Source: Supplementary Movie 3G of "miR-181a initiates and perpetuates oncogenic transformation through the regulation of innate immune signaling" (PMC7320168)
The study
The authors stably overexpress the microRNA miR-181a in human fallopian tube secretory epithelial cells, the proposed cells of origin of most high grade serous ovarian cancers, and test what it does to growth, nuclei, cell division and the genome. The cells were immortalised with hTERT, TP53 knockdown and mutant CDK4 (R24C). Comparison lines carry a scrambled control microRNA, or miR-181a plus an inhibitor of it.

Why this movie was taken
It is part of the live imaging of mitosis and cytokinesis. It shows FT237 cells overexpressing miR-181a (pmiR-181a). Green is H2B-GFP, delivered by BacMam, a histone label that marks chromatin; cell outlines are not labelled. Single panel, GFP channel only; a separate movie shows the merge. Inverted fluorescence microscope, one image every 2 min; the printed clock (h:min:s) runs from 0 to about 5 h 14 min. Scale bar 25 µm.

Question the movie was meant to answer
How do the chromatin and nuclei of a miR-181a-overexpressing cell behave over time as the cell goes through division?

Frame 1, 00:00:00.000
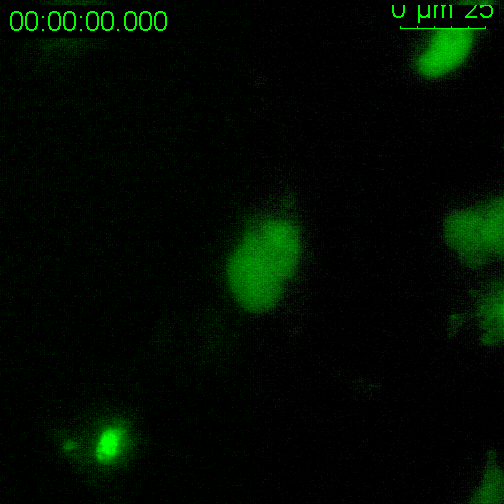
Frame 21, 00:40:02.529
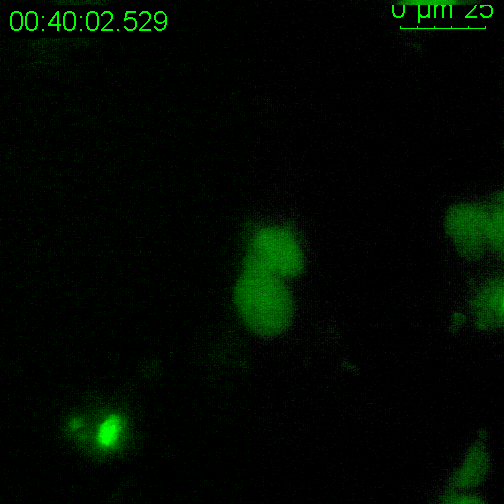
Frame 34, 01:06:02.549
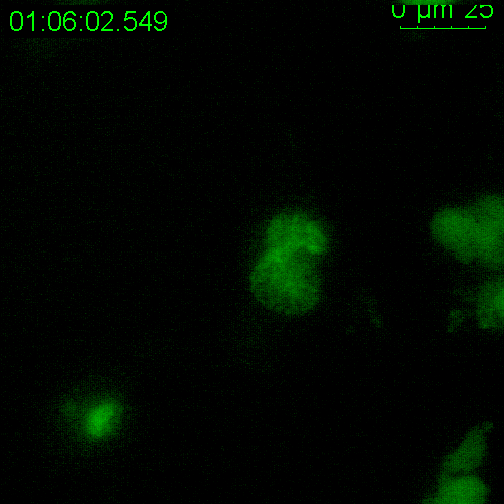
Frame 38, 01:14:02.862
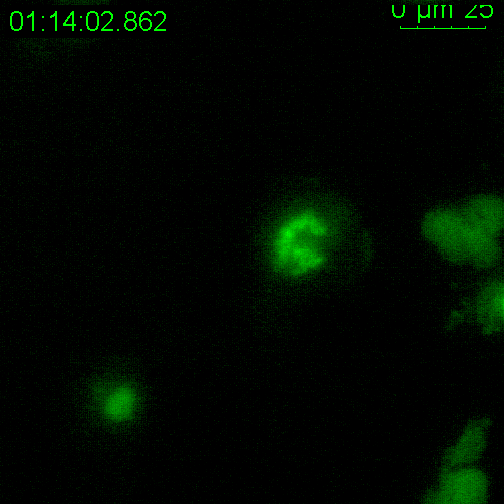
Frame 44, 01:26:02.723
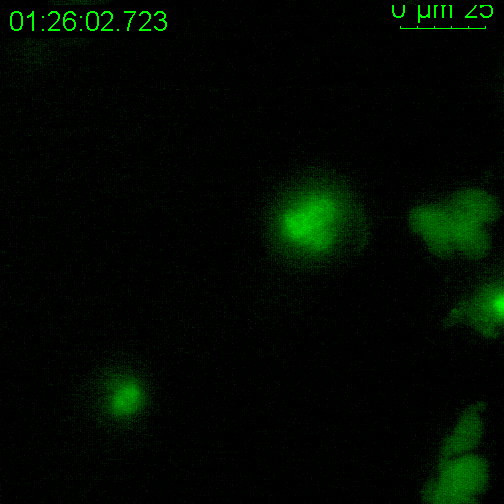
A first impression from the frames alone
A nuclear cleft deepens for about 50 min before chromatin condenses, and the prometaphase horseshoe opens on the same side. Frames: a shallow dent becomes a deep cleft and then a hooked notch by frame 34. At frames 36-38 the condensed chromosomes form a C open on that side. Known: centrosomes and dynein-linked microtubules can invaginate the envelope before breakdown, and chromosomes can ring the early spindle. Inference: the cleft may house the centrosomes, perhaps extra ones held together, so interphase nuclear shape could predict early spindle geometry and possibly the later tripolar outcome. Alternatively, the C simply inherits the bilobed nuclear shape.

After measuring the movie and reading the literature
Nuclear dent matches early mitotic chromosome horseshoe
In three of three readable cells, a notch in the nucleus before division lined up with a notch in the newly condensed chromosomes, but the clear deepening of the notch before division was seen in only one of them, and its cause was not tested.

Three limits come first. No centrosome, microtubule or envelope marker exists here, no control with labelled chromosomes could be used, and only three cells could be read. The cause of the dent is therefore untested.

What is seen: a lobed nucleus of a miR-181a-overexpressing fallopian tube cell carries a notch, and when its chromosomes condense they form a C open on that side. The notch is visible from the first frame. It stays 5-8 pixels deep for over half an hour, jumps to about 17 pixels (5 um) between roughly 36 and 48 minutes, relaxes slightly, then hooks just before envelope breakdown at 66-70 minutes. Thresholds agree in outline, total histone signal is nearly constant and edges stay sharp. So the first reader's steady 50 minutes is mainly a 12-minute step, ahead of overt condensation at about 58 minutes. The cleft points to -11 to -16 degrees before breakdown; the C opens at -5.

Sister movies: direction agrees in 2 of 2 readable ones, making 3 of 3 cells. 3C keeps notches on both sides of its waist; 3E keeps a very small one near 125-130 degrees. Both segregate two ways, so the match is not tied to three-way division. Clear deepening is 1 of 3: 3E shows none and 3C is saturated.

Results against simple copying: the main nucleus also had a shallow left notch that was not kept; 3C briefly shows other notches as deep; 3E's notch is near resolution and loses its direction within minutes. On whether deepening marks mitotic entry, one of three undivided nuclei gained about 8 pixels in 24 minutes, against about 11 here; two did not. That is unsettled.

I favour chromosomes condensing where they lie and copying a lobed outline, with lobes rearranging as the nucleus spread. A centrosome in the cleft may contribute: such invaginations at mitotic entry are known, dynein draws chromosomes into a rosette, and the late hook fits. Phase contrast neither shows nor excludes one. The link to tripolar outcome is weak: the C fills by 86 minutes, about 50 minutes before anaphase.

The paper reports multilobed parents and shows this multipolar sequence in Fig. 3f, but I found nothing on cleft dynamics or chromosome orientation; its Supplementary Figures were not supplied. The nearest paper opened is PMC10791920. What remains is a direction match in three cells: a modest case of known kinds, worth a centrin/H2B test.

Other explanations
1. CENTROSOME/DYNEIN invagination plus a rosette around the young spindle (about 35% as an important contributor; compatible with inheritance). For: late hook, C shape, loss of the other notch, timing near mitotic entry; invaginations at G2-M are known, dynein-driven rosettes are known. Against: notch exists at least 66 min before breakdown; 3E shows no deepening; 1 of 3 undivided nuclei also deepened. Not tested: no label; phase merge neither shows nor excludes a centrosome.
2. EXTRA CLUSTERED CENTROSOMES predicting tripolarity (about 7%). For: this 1 cell divides three ways. Against: match also precedes 2 of 2 two-way segregations (3C, 3E); the opening fills by frame 44, about 50 min before anaphase at 68-70, with no trackable link to poles.
3. PROJECTION: lobes unfolding in the plane (about 35% as contributor to deepening). For: area +18%, longer axis, constant total. Against: waist narrows by a third.
4. IMAGING ARTEFACT (under 3%): thresholds, bleaching, edge sharpness and saturation checked.

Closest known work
Nearest: PMC10791920 (opened at passages): LINC/dynein position centrosomes in prophase; discusses centrosome-mediated envelope invaginations at G2-M, citing Georgatos 1997, Beaudouin 2002, Salina 2002. Same: nuclear deformation before breakdown. Different: centrosomes imaged; no cleft-to-horseshoe comparison in passages read.
PMC5832872 (opened at passages): prometaphase rosette driven by dynein poleward motion. Same: early prometaphase chromosome array. Different: not tied to a prior nuclear cleft.
PMC8014196 (opened at passages): review of nucleus-cytoskeleton forces at mitotic entry.
PMC2719800 (opened at passages): multipolar spindles usually coalesce before anaphase; no cleft predictor in passages read.
PMC2850381 (opened, no match for invaginat/deform): abstract links BICD2/dynein to G2 centrosome tethering.
PMC13258745 (abstract only): perinuclear actomyosin contraction after breakdown.
Left as new: only that cleft direction and prometaphase notch direction agree, in 3 cells. The search was of titles and abstracts in open papers.

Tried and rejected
Steady 50-min deepening: rejected, mostly a step at 36-48 min with partial relaxation. Deepening as general: 3E falls from 2.8-3.6 px (frames 1-5) to 1.4-2.2 (11-13), then 4.1 in the condensed mass; 3C 4.5-5 -> 8 px but 66-77% saturated. Deepening as specific to mitotic entry: unsettled; 1 of 3 undivided nuclei deepened by about 8 px, 2 of 3 did not. That neighbour's values after frame 100 are segmentation merging with adjacent signal and were discarded. Link from C to tripolar poles: opening lost by frame 44, mass blurred to frame 66. Control 1A and movie 3A: unusable. One script failed, replaced by; one print was cut, repeated in a check.

